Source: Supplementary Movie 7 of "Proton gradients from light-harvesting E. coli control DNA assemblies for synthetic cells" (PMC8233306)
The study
The authors engineer E. coli to overexpress xenorhodopsin, a light-driven, inward-directed proton pump, and test whether the bacteria can act on pH-sensitive DNA structures in synthetic cell-like compartments.

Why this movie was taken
A giant unilamellar lipid vesicle (GUV), coated outside with cholesterol-tagged DNA, sits in an unbuffered solution of the bacteria and DNA origami plates. The plates carry a pH-sensitive triplex-forming strand that can pair with the cholesterol-tagged DNA; the staples that let plates join together are left out. A title card precedes a single-panel confocal time series (561 nm excitation). Orange is the Cy3-labelled origami; the bacteria carry a GFP or mCherry tag on the pump (which one here is not stated), so they may also show in this channel. The lipid dye (Atto488) is apparently not shown. White light was on from 35-50 min and 110-155 min, otherwise off. Printed clock in minutes, reaching 160 min; frame interval not stated. Scale bar 20 µm.

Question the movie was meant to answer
Does the distribution of DNA origami around the GUV change over time, and does any change relate to the light and dark periods?

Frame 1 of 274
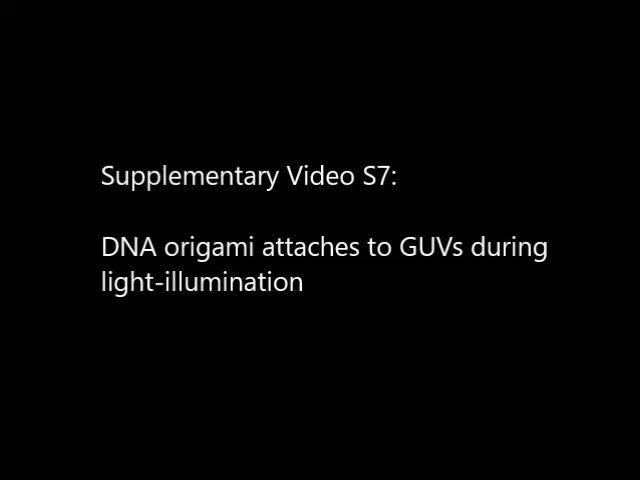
The system couples a living proton pump to a DNA switch on a synthetic membrane. E. coli overexpressing xenorhodopsin should, when its retinal absorbs light, carry protons from the medium into the cytoplasm. Because the solution is unbuffered, even modest uptake by many cells can raise the external pH. In the dark, pumping stops, and proton leak and metabolic acid could bring the pH back down.

The origami plates read that pH through their triplex-forming strand. In triplexes of this kind, Hoogsteen pairing involving cytosine needs protonation, so acidity favours the closed triplex and alkalinity opens it. The opened strand would probably then be free to pair with the cholesterol-anchored DNA on the GUV, gathering Cy3 plates at its surface. Without the linking staples, plates should bind singly rather than polymerise into a lattice. The experiment asks whether plates gather during the two light periods and leave in the dark, a reversal that would argue against slow, nonspecific sticking.

Nothing biological is visible yet: this frame is a title card stating the authors' conclusion that origami attaches to GUVs during illumination. The starting state, presumably plates mostly free in solution in the dark, remains to be seen.

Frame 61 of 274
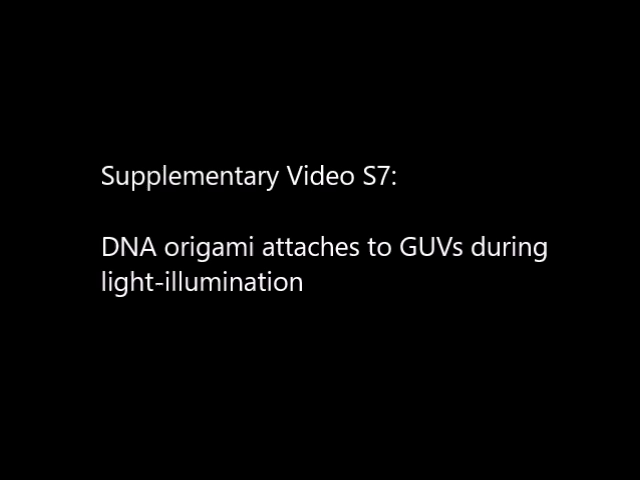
The bacteria, origami plates and vesicle have not yet come into view: the title card is still showing, so this interval says nothing about pumping, pH or DNA binding, and no experimental time has passed.

When the recording opens, the dark period before the first illumination at 35 min will be the baseline that matters. If the triplex is closed at the starting pH, the Cy3 plates should be spread through the medium with little enrichment at the GUV membrane. A rim already present in the dark would instead suggest that some strands are open from the start, or that plates stick to the membrane without the switch. Any bright rod-shaped bodies would need care, since tagged pump in the bacteria may add to the Cy3 signal.

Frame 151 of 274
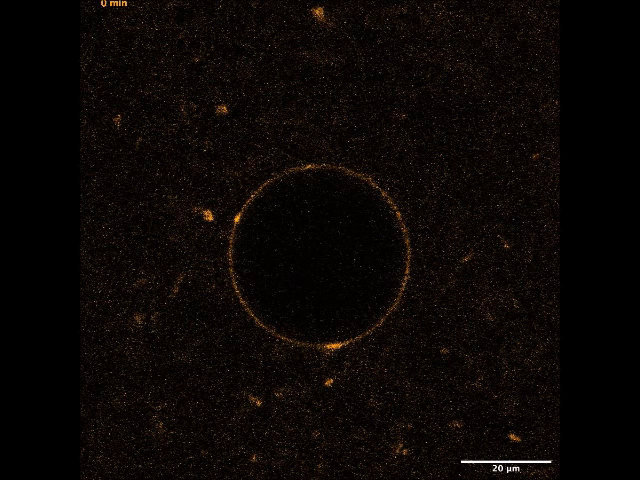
Some origami is probably already on the vesicle before any light is given: at 0 min, in the dark, the GUV membrane carries a thin, continuous Cy3 rim several times brighter than the surrounding medium. A fraction of the triplex strands may be open at the starting pH, or some plates may stick without the switch; one frame cannot separate these. Most plates could still be free, because the medium is a far larger reservoir than the membrane. Light-dependent attachment must therefore appear as a gain over this rim.

The lumen of the roughly 40 µm vesicle is darker than the medium, so the membrane is intact and keeps plates outside, where the cholesterol-anchored DNA sits. The scattered bodies a few micrometres long are probably E. coli carrying adsorbed origami or tagged pump, though plate aggregates are possible. They are probably a minority of the cells: in a companion GUV movie with bacteria shown in their own channel, cells crowd the field but only a few are bright in the DNA channel. Two brighter patches on the rim could likewise be bacteria or clumps touching the membrane, so the smooth stretches between them are the better measure of binding.

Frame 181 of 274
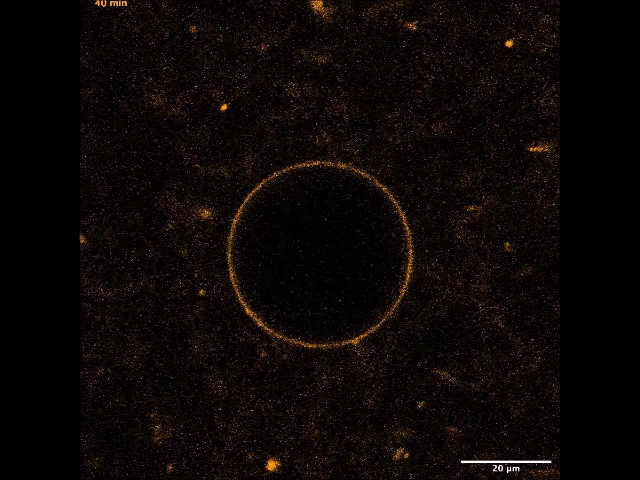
Origami plates are probably now being recruited to the GUV: the Cy3 rim shows no upward trend through the dark, is still at baseline at 35 min when the light comes on, and by 40 min is about 1.8 times the dark level. The gain runs around the whole membrane, as expected if bacterial proton uptake raises the pH of the shared medium and opens triplexes everywhere, rather than only beside individual cells. Plates must still diffuse to the membrane and pair with its DNA, so a response within five minutes is plausible. The lumen stays dark, which argues against stray light or higher gain.

The flat dark baseline makes steady nonspecific sticking a weaker explanation. A focus shift is also unlikely: the vesicle's outline widened from 39.9 to about 40.5 µm during the dark without any rim gain, then held that width as the rim brightened. The bright rim patches come and go, so they are probably bacteria or clumps touching the membrane transiently. Pumping and pH are inferred here; reversal in the coming dark is the next test.

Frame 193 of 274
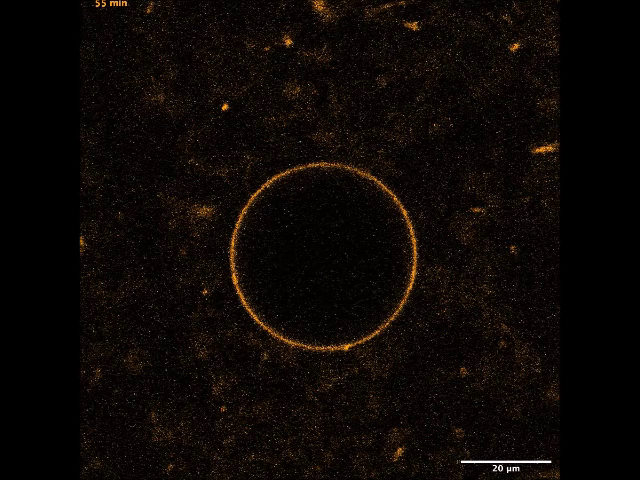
Origami plates keep accumulating on the GUV while the light is on: the Cy3 rim strengthens around the whole membrane from 40 to 45 to 50 min, reaching about 2.7 times its dark level, with each five-minute step smaller than the last. That graded, slowing rise would fit bacteria progressively alkalinising the unbuffered medium, plates arriving by diffusion, or both. The vesicle does not shrink and its lumen stays dark, so the gain is not explained by a shrinking membrane or by plates leaking in.

At 55 min, five minutes into darkness, accumulation has stopped: the rim is about 6% below its 50 min value, but well above its level at 40 min. A few weakly held plates may be leaving, though so small a drop could also be bleaching. Most attachment has outlasted the light so far. In a companion movie of these bacteria with a pH dye, the light-induced rise largely reverses within minutes, so lasting alkalinity is not the favoured reason; a strand already paired with its anchor may release slowly even as free triplexes re-form. Largely irreversible binding would look the same at this stage. A small bright patch on the lower membrane is probably another bacterium or clump in contact, not concentrated binding.

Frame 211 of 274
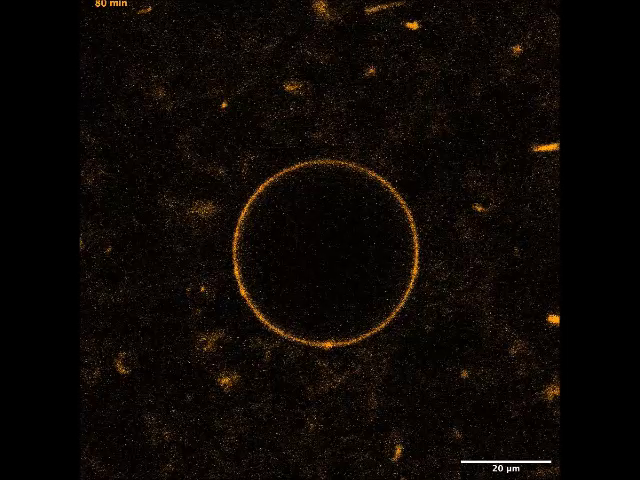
The GUV has stopped gaining origami and lets little of it go: the Cy3 rim slips to about 9% below its 50 min peak by 65 min, then stays level to 80 min, 30 min into darkness. The end of accumulation fits bacterial pumping stopping with the light, though filled anchor sites would also give a plateau. The early slip may be a small releasable fraction or bleaching; substantial reversal, the stronger test, has not appeared. Because the pH-dye companion movie shows the medium relaxing within minutes, the better guess is that strands paired with their anchors seldom come off, perhaps helped by several pairs per plate; if so, the membrane keeps a record of the last illumination rather than tracking pH minute by minute. The pH in this sample is not measured.

The medium looks slightly dimmer by 80 min, perhaps from bleaching or loss of free plates, but the rim does not gain correspondingly. Several elongated bodies, probably bacteria, stay in place and grow brighter through the dark, and others emerge below the vesicle; they are probably settling into focus, adsorbing plates, or both. This change needs no light. The small bright spots on the membrane remain brief.

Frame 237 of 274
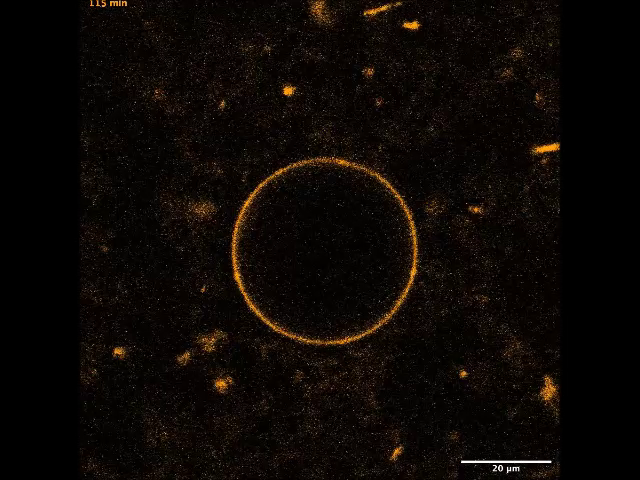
The GUV holds its origami through the rest of the dark period, then gains more as the light returns. From 80 to 110 min the Cy3 rim shows no sustained loss, so an hour of darkness has not visibly reversed the bulk of attachment. This weakens the idea of readily reversible binding. Either this medium re-acidifies far more slowly than in the pH-dye companion movie, or paired strands are not displaced at the pH reached in the dark.

The rim is still at its dark level at 110 min; at 115 min, five minutes into the second illumination, it is about 20% brighter, with a gain in every part of its circumference, while the lumen stays dark. Renewed bacterial proton uptake could be opening more triplexes, which would mean that the earlier plateau did not reflect filled anchor sites. The step is roughly ten times the plateau's usual fluctuation and the vesicle's diameter hardly changes, so a focus shift is a poor explanation.

Another body, probably a bacterium, has stayed beside a settled cluster below the vesicle since 100 min, whereas the bright contacts on the membrane remain mostly brief.

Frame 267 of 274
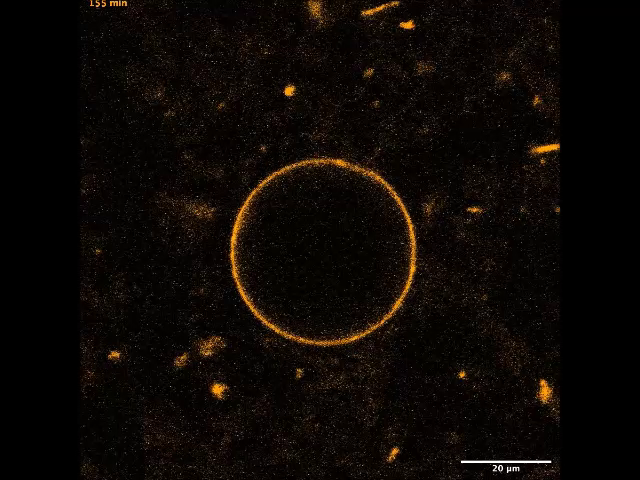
The GUV keeps collecting origami through the second light period. The gain seen at 115 min continues: by 155 min the Cy3 rim is about 1.5 times its dark plateau, denser around the whole circumference. A focus shift is a weak explanation, because the vesicle keeps its diameter and the lumen remains dark. The membrane therefore still had free anchor DNA after the first plateau, as expected if renewed proton uptake opens triplexes on more plates.

This gain is fastest at the start and slows: the first five minutes gave more than the last half hour, and only about 5% is added between 140 and 155 min. The second addition, over 45 min, is about three quarters of what the first light period gave in 15 min. Free plates or anchor sites may be running low, or the external pH may be levelling off as proton leak balances pumping; Cy3 alone cannot distinguish these. The medium dims slightly, which fits depletion or bleaching.

Most of the visible bodies stay where they settled, with no crowd forming at the GUV. Most bacteria are probably too faint to see in this channel, so their contact with the membrane cannot be judged; the even gain around the rim is the better evidence for a signal carried by the shared medium. Two gains in light, separated by a flat dark period, support light-driven but poorly reversible attachment.

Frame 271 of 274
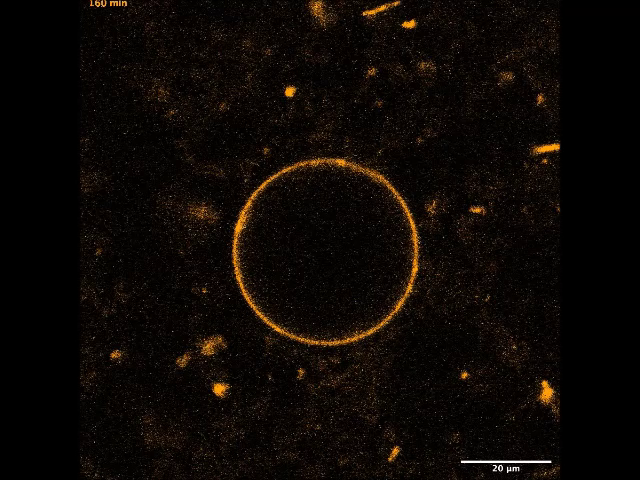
The GUV keeps its origami coat as the second dark period begins: at 160 min, five minutes after the light went off, the Cy3 rim is still continuous and within 1% of its 155 min value, but no longer growing. This resembles the outcome at 55 min, when growth also stopped and most attachment outlasted the light, although that first coat had slipped slightly. One time point is too short to test release of strongly held plates. The hour-long plateau before the second illumination remains the better evidence that bound plates seldom leave.

A small thickening on the membrane is probably another clump or bacterium in contact, or a local cluster of plates. The vesicle and the settled bodies move together slightly, which is drift rather than swimming or a response to darkness.

Over the whole movie, origami accumulates in light and is held in dark. Bacterial pumping remains the likely cause, but proof needs a pH readout in the same sample and controls with bacteria lacking the pump.

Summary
E. coli overexpressing xenorhodopsin should take up protons in light and so raise the pH of the unbuffered medium, as seen for another xenorhodopsin in E. coli (PMC5118547). Alkalinity should open the triplex strand on the origami plates, letting it pair with cholesterol-anchored DNA on the GUV. Neither pumping nor pH is shown here; the readout is Cy3 at the membrane.

At 0 min the GUV already carried a thin Cy3 rim, so some plates were bound in the dark, and this showed no upward trend to 35 min. By 40 min, five minutes into the first light period, the rim was about 1.8 times brighter around the whole membrane, and by 50 min about 2.7 times. In darkness it slipped by about 9% by 65 min, then stayed level to 110 min. The second light period added about 20% within five minutes and reached 1.5 times the plateau by 155 min, slowing as it went. The coat persisted at 160 min. The dark lumen shows that plates stayed outside. The even gain around the rim fits a signal carried through the shared medium; most bacteria are probably too faint here to judge whether they touch the GUV.

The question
Yes, the distribution changes: origami accumulates on the GUV during light and is mostly retained in darkness. Both gains are clear and begin within five minutes of light (frames 178 and 181: 35 and 40 min; frames 234 and 237: 110 and 115 min). The hold between frames 200 and 234 is also clear. Substantial detachment in darkness is not seen, and the final dark period covers only one time point. A focal shift does not explain the gains: the outline widened from 39.9 to about 40.5 µm in the first dark period without brightening, and changed by about 0.1 µm or less across each onset. With one vesicle and no pump-free control or pH readout, the movie cannot prove that pumping is the cause.

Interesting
The membrane behaves like a ratchet, gaining plates in light and holding most of them through an hour of darkness. Lasting alkalinity is not the favoured reason, because in the companion pH-dye movie the signal falls most of the way back within about three minutes of darkness, though after shorter pulses and perhaps with some lamp light in the step. Several DNA pairs per plate may help, but may not be needed: simple triplex-forming DNA also stays on a GUV for 20 min after light in another companion movie, although its rim is near the display ceiling. Paired strands may instead need a more acidic pH to release than to stay closed; adding acid does free such DNA from droplet edges in a further companion movie. I am confident of the retention, not of its cause. Adding acid in darkness while recording a pH dye, with plates carrying one or several triplex strands, would test this.

Several settled bodies, probably bacteria, brighten steadily from about 40 min, through the dark as well as the light. Cells may adsorb origami without the light switch and compete with the GUV, or settle into focus. The medium dims by about 16% from 60 to 155 min, which fits depletion, bleaching or both. Confidence is low to moderate. Unlabelled origami and z-stacks would test this.

Some rod-shaped bodies measure about 6-8 µm, long for typical E. coli, and two run to the edge of the field. A companion GUV movie shows a few filaments tens of micrometres long among many short cells, so some cells in these preparations probably fail to divide. Whether pump overexpression causes this is a guess. Membrane and DNA staining of induced and uninduced cells would test it.

